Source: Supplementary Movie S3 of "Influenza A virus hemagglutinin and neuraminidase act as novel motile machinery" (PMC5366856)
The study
The authors label purified influenza A virus with a fluorescent dye, place it on glass coated with a receptor glycoprotein, and follow single particles to test what the viral surface proteins hemagglutinin (HA, binds sialic acid receptors) and neuraminidase (NA, an enzyme that cleaves sialic acid) do after attachment.

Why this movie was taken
It is the drug-treated condition, with the NA inhibitor zanamivir present. The virus is A/Aichi/2/68 (H3N2), labelled with the lipophilic dye R18, so each bright spot is labelled virus close to the glass. There are no cells; the glass carries immobilised fetuin, the receptor, mixed with albumin (10% fetuin). Single panel, greyscale, total internal reflection fluorescence microscopy with a 150x objective. Images were usually taken every second for up to 15 min; the exact duration of this file is not stated. Playback is 100x speed and no clock is printed. Scale bar 1 µm (seen in the first frame). The untreated condition is not in this file.

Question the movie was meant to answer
How do individual virus particles behave on the receptor-coated surface over time when NA is inhibited?

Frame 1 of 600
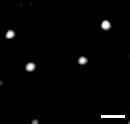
Influenza A virions are resting on a lawn of fetuin, whose glycans end in the sialic acids that the virus uses as receptors. Each virion carries hundreds of HA trimers and a smaller number of NA tetramers. A single HA-sialic acid bond is weak and short-lived, so a virion is held by many bonds at once, which break and re-form across the contact patch. NA normally cuts sialic acid from nearby glycans, which lowers the number of bonds available and can free the particle or bias where new bonds form. Zanamivir occupies the NA active site, so here the receptor should stay intact, and the movie tests what HA binding alone allows: staying put, wobbling, travelling or detaching.

At the start, four bright, well-separated virions lie within the evanescent field, with a few dimmer ones at the margins, so they are within a few hundred nanometres of the glass and probably already bound through HA. Their spots are roughly 0.4 µm across, wider than a typical 0.1 µm virion because optical blur sets their size, so virion shape cannot be read. Brightness differences may reflect R18 loading, distance from the glass or small clusters. One frame cannot yet show whether any virion moves.

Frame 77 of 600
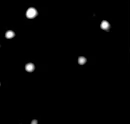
A new virion joins the surface and stays, so HA can still capture virus from solution while zanamivir blocks NA. The newcomer is absent at frame 23, shows about a quarter of its later signal at frame 24, roughly 70 nm to one side of its final place, and is fully bright and seated by frame 25, with no trail leading to it. It therefore probably diffused down from the medium, reaching the glass partway through an exposure, rather than travelling along it. It then holds its place through frame 77, roughly 50 s if frames are one second apart. Its HA probably engaged several sialic acids within about a second of contact. Its brightness, above that of its neighbours, could mean more R18 or a small cluster.

The four original virions also keep their places, as does a dimmer one cut by the edge of the field: their shifts of about 30 nm or less are largely shared, which points to stage drift rather than crawling. With the receptor presumably uncut, individual bonds can break and re-form while the rest hold the particle, so no net movement follows. Fainter specks come and go, perhaps virus passing near the glass without binding, though some may be noise.

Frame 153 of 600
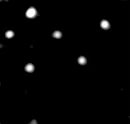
A second virion lands and stays, so the surface is gaining virus while no bound virion leaves. This newcomer, dimmer than most of its neighbours, is absent at frame 105 and present at frame 106 in the open space between the settled virions, and it is still there at frame 153, about 47 s later if frames are one second apart. As with the first arrival, no track leads to it, so it probably came from solution. It stays within its landing site but is looser than its neighbours: its position scatters by about 30 nm over these frames, twice that of an original virion of similar brightness, with brief excursions of 60 to 80 nm that return. Probably few HA-sialic acid bonds hold it at first, which would let it rock or shift on its tether.

One original virion becomes about 20% brighter in a single step at frame 87 and drops back as abruptly at frame 124, while its centre stays put and the others do not change. A weakly labelled particle lodging against it and leaving would do this; so might a change in its height or orientation.

The earlier virions otherwise keep their places. Arrival without release is what HA binding to uncut receptor predicts. Non-specific sticking to the coated glass could look the same, and this movie alone cannot exclude it.

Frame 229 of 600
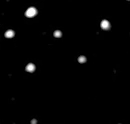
All six settled virions stay bound and none arrives or leaves, so capture has paused while the grip on the surface persists, but two of them re-seat locally. One original virion steps about 40 nm near frame 157, steps again near 180 and briefly back near 200, then settles about 40 nm from its place at frame 153, several times the frame-to-frame jitter and not shared by its neighbours. The second newcomer swings about 50 nm aside for several seconds near frame 175 and returns, then steadies. The other virions move about 20 nm together, as stage drift would.

Small hops that end in a new resting place fit a virion whose HA bonds break on one side and re-form on neighbouring glycans while the rest hold. They do not add up to travel: with NA blocked and the glycans presumably intact, nothing should favour the next step in any direction. Such slack in one of the virions present from the start also shows that a hold lasting minutes is not completely rigid.

All virions dim together at frames 158 and 159 and recover by 160, which points to focus or illumination rather than loosening of HA. Faint signals beside two of the virions do not persist, and these may be unbound virus passing by or noise.

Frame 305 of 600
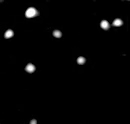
A third virion binds the fetuin lawn, so HA capture resumes after the pause, and this one visibly re-seats before it locks. It lands about 0.5 µm from one of the original virions, absent at frame 288 and present at 289, then shifts by about 100 nm over the next six frames (roughly 6 s at one frame per second) and stays within jitter from frame 295 through 305. The shift is about one virion width, is not shared by its neighbours, and runs around the neighbour rather than toward it. Probably a first few HA bonds held it loosely, letting it roll or swing until more engaged; with NA blocked, it then stops instead of continuing.

Its neighbour keeps its place and shows no obvious loss of signal, so the newcomer probably came from solution rather than splitting off. In other work, loss of NA activity can let influenza particles clump, because sialic acid left on viral envelope glycoproteins can bind HA on other virions. Here the gap is several times a typical virion's width, and the faint bridge between them may be blur, so separate attachment to fetuin is more likely.

All earlier virions remain bound, and their small shifts are largely shared, so stage drift accounts for most of them.

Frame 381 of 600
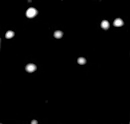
All seven settled virions keep their hold on the fetuin and none arrives or leaves, so bound virus is again stable while capture pauses. They end about 20 to 25 nm from where they were, all in the same direction, so stage drift explains the shift better than crawling. The third newcomer has now stayed about 90 frames (roughly 90 s at one frame per second), and since its early re-seating it has been as fixed as virions present from the start.

It and its close neighbour also keep their spacing, and the faint bridge between them fades and returns without either moving. That strengthens the view that they bound separately rather than clumping.

Dim specks appear at different places in single sampled frames and do not persist. If they are virus rather than noise, those particles probably came near the glass without forming enough HA-sialic acid bonds to stay, which is plausible where albumin leaves receptors sparse.

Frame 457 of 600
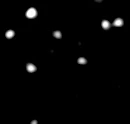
All seven settled virions remain bound and none joins or leaves, so the zanamivir-treated population is still locked in place. The original four have now held for 456 frames, about 7.6 min at one frame per second, and the third newcomer for nearly 170. Averaged over several frames, every virion shifts by only about 10 to 15 nm, all to the same side, so slight stage drift explains it and no virion rocks or travels measurably on its attachment patch.

Release would require all of a virion's HA bonds to be open at the same moment. With sialic acids uncut, that is probably very rare, because a broken bond can re-form before its neighbours let go. In other work, influenza virus held on sialoside-coated sensors with NA inhibited showed virtually no dissociation (PMC6107293).

One original virion shows a faint extension at frame 444 that is gone by frame 457, with the virion unmoved and about as bright as before. That is more likely a passing unbound particle or noise than a step or a loss of material. Rotation in place would be invisible here, since R18 labels the whole envelope.

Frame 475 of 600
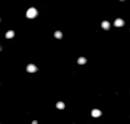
Two more virions reach the fetuin surface 11 frames apart, so it can still capture virus late in the movie, probably through HA and sialic acids that blocked NA has left intact. The fourth newcomer is absent at frame 462 and present at frame 463 in a previously empty stretch, bright at once. It then stays put, almost within jitter, through frame 475, roughly 12 s at one frame per second. The fifth appears at frame 474, about 1.6 µm away, and is still there at 475. Two frames are too few to tell whether it is bound or just touching.

Neither leaves a track, and every settled virion is still in place, so both probably diffused down from solution. Long gaps followed by two close arrivals fit chance encounters, without the first helping the second. The empty stretch was therefore not unable to bind virus; probably none had landed there firmly until now.

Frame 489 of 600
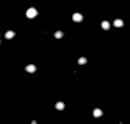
A sixth newcomer binds the fetuin lawn, the third arrival in under 30 frames, so free virus is still reaching usable receptors. It is absent at frame 486, at about half its later signal at 487 and fully bright from 488, in the open space between the brightest virion and the close pair, and no trail leads to it. The one-frame rise could mean that it first hung loosely, farther from the glass, and was then drawn down as more HA molecules engaged sialic acid. More simply, it landed partway through the exposure at frame 487. Seen in three frames, it is not yet proven to be held.

The fifth newcomer, uncertain before, stays through frame 489, about 15 s at one frame per second, so it did bind. No virion leaves.

The fourth newcomer, about 16 s after landing, hops roughly 60 nm between frames 478 and 480 without its neighbours and then holds its new place. The hop is several times the jitter, so it is a real re-seating: probably some HA bonds let go and others caught on nearby glycans. It is under a virion's width and is not followed by another step, so it is not sustained travel.

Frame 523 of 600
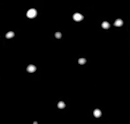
The sixth newcomer is now confirmed as bound: it holds its place between the brightest virion and the close pair from frame 489 through 523, about 34 s at one frame per second. Its signal also stays strong, so whatever caused its dim first appearance, it is now firmly seated, probably by many HA-sialic acid bonds. No further virion stays on the surface and none leaves, so all ten settled virions remain after the burst of arrivals.

Most virions shift by 25 nm or less. The exception is the fifth newcomer, which hops about 40 nm near frame 498, roughly 24 s after it landed, and then holds. Its neighbour, the fourth newcomer, made a similar hop some 16 s after its own landing. Both hops are single steps, which fits a recently landed virion shifting onto a better set of HA-sialic acid bonds, and neither amounts to travel over the fetuin.

Nearly all spots look dimmer and smaller at frame 523 than at 517. Because the drop is shared and sudden, a slight focus or illumination change is likelier than simultaneous loosening of HA bonds. The dim central virion fluctuates from frame to frame without a fading trend, so nothing suggests that it is being released.

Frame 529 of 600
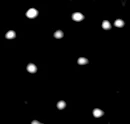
All the settled virions keep their places on the fetuin and none arrives or leaves, so HA probably still holds them while zanamivir blocks NA. The drop in R18 signal at frame 523 deepens at 524, then reverses across nearly all virions by 525 and stays reversed through 529. A recovery this quick and shared supports the earlier reading of a brief focus or illumination change, since bleached dye would not return and virions would not loosen and re-bind in unison. The dim central virion dips most, to about half, and recovers fully with the others, so it has lost neither its dye nor its hold.

At frame 525 that virion shows a faint extension on one side, which shrinks by 526 while the virion stays put. An unbound particle passing close by, or noise, fits better than a step: a virion exchanging HA bonds to travel would end up displaced, and this one does not.

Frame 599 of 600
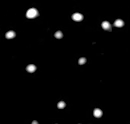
The ten settled virions remain locked to the fetuin until the movie ends, and none arrives or leaves over these last 70 frames. Shifts are about 15 nm or less and build no trend, even in the newcomers that hopped soon after landing, so HA bonds probably break and re-form within each contact patch without carrying the particle away.

One of the close pair often shows a faint extension on the same side, while its centre stays put. It showed the same bulge in most frames since the start of the movie, before its partner landed, and several other virions also have a favoured side. Optical blur or image processing is therefore likelier than a newly tethered particle or a link between the two. The dim central virion fluctuates but ends at its usual brightness, so it shows neither bleaching nor a lasting change in height.

Across 600 frames, about 10 min at one per second, six virions were captured and none of the settled ones crawled away or detached; a dimmer one cut by the edge of the field also stayed throughout. Movement was limited to hops of up to about one virion width, mostly soon after landing. That fits HA holding fast while zanamivir protects the receptors, although attributing the immobility to blocked NA requires the untreated comparison.

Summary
Influenza A virions dock on fetuin when many weak HA-sialic acid bonds form at once. The bonds probably keep turning over, but with zanamivir blocking NA the receptors should stay intact, so a broken bond can re-form before the rest let go. The movie fits this picture, although single bonds cannot be seen. Four well-resolved virions, bound at frame 1, hold to the end (about 10 min at one frame per second), as does a dimmer one cut by the edge of the field. Six more are captured, first seen at frames 24, 106, 289, 463, 474 and 487. None leaves a track, so they probably diffused down from solution. Several then re-seat before locking: the third newcomer shifts about 100 nm in its first 6 s, the fourth and fifth each make one hop of about 60 and 40 nm some 16 and 24 s after landing, and the second is loose for its first minute or so. After that, virions mostly stay within 10 to 20 nm apart from shared drift. One original virion also shifts, by about 40 nm in steps between frames 157 and 204. None of these ten detaches. Shared dips in R18 signal at frames 158 to 159 and 523 to 524 recover at once and are probably optical.

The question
With NA inhibited, virions stay where they bind. None of the ten well-resolved virions crawls away or detaches, and the surface gains particles: four at frame 1, seven at 457, ten from 487 to the end. The largest displacement is about one virion width. In the paper's untreated movie of the same virus (Supplementary Movie S2), by contrast, many virions wander 0.3 to 1 µm or more, which supports a role for NA in motion and shows that virus on such a surface is not simply stuck. In other work with a related NA inhibitor, binding to sialoside-coated surfaces was virtually irreversible, and NA activity drove rolling and release (PMC6107293). Limits remain: this is one small field with few virions, the fetuin density of the untreated movie was not checked, rotation would be missed, and non-specific sticking in the drug-treated sample is not directly excluded. Other faint signals at the margins last only a few frames, so brief contacts that fail to bind cannot be excluded.

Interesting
Newly landed virions move more than settled ones. Four of the six newcomers hop or wobble by roughly 40 to 100 nm, mostly within about 30 s of landing, then become still. HA contacts may accumulate and trap the particle without NA, perhaps after a short roll onto more receptors. Confidence is moderate, because the hops are well above jitter but few, and one original virion also steps. Tracking many arrivals at several fetuin densities would show whether settling time depends on receptor number.

One original virion becomes about 20% brighter in one step at frame 87 and returns in one step at frame 124, without moving. A dim particle may have lodged against it and left, which would be a contact that failed to hold; a change in height or orientation is the alternative. Confidence is low. Two-colour virus mixtures, with and without sialidase pretreatment of the virus, would test for HA bridging between virions.

Three virions bind between frames 463 and 487, as many as in the preceding 460. Random timing would crowd three of six arrivals this tightly in roughly 8% of movies, and their separate landing sites argue against one virion recruiting another. Mixing of the medium is another possibility. Confidence in a real change is low. Arrival times from many fields, with flow controlled, would test it.

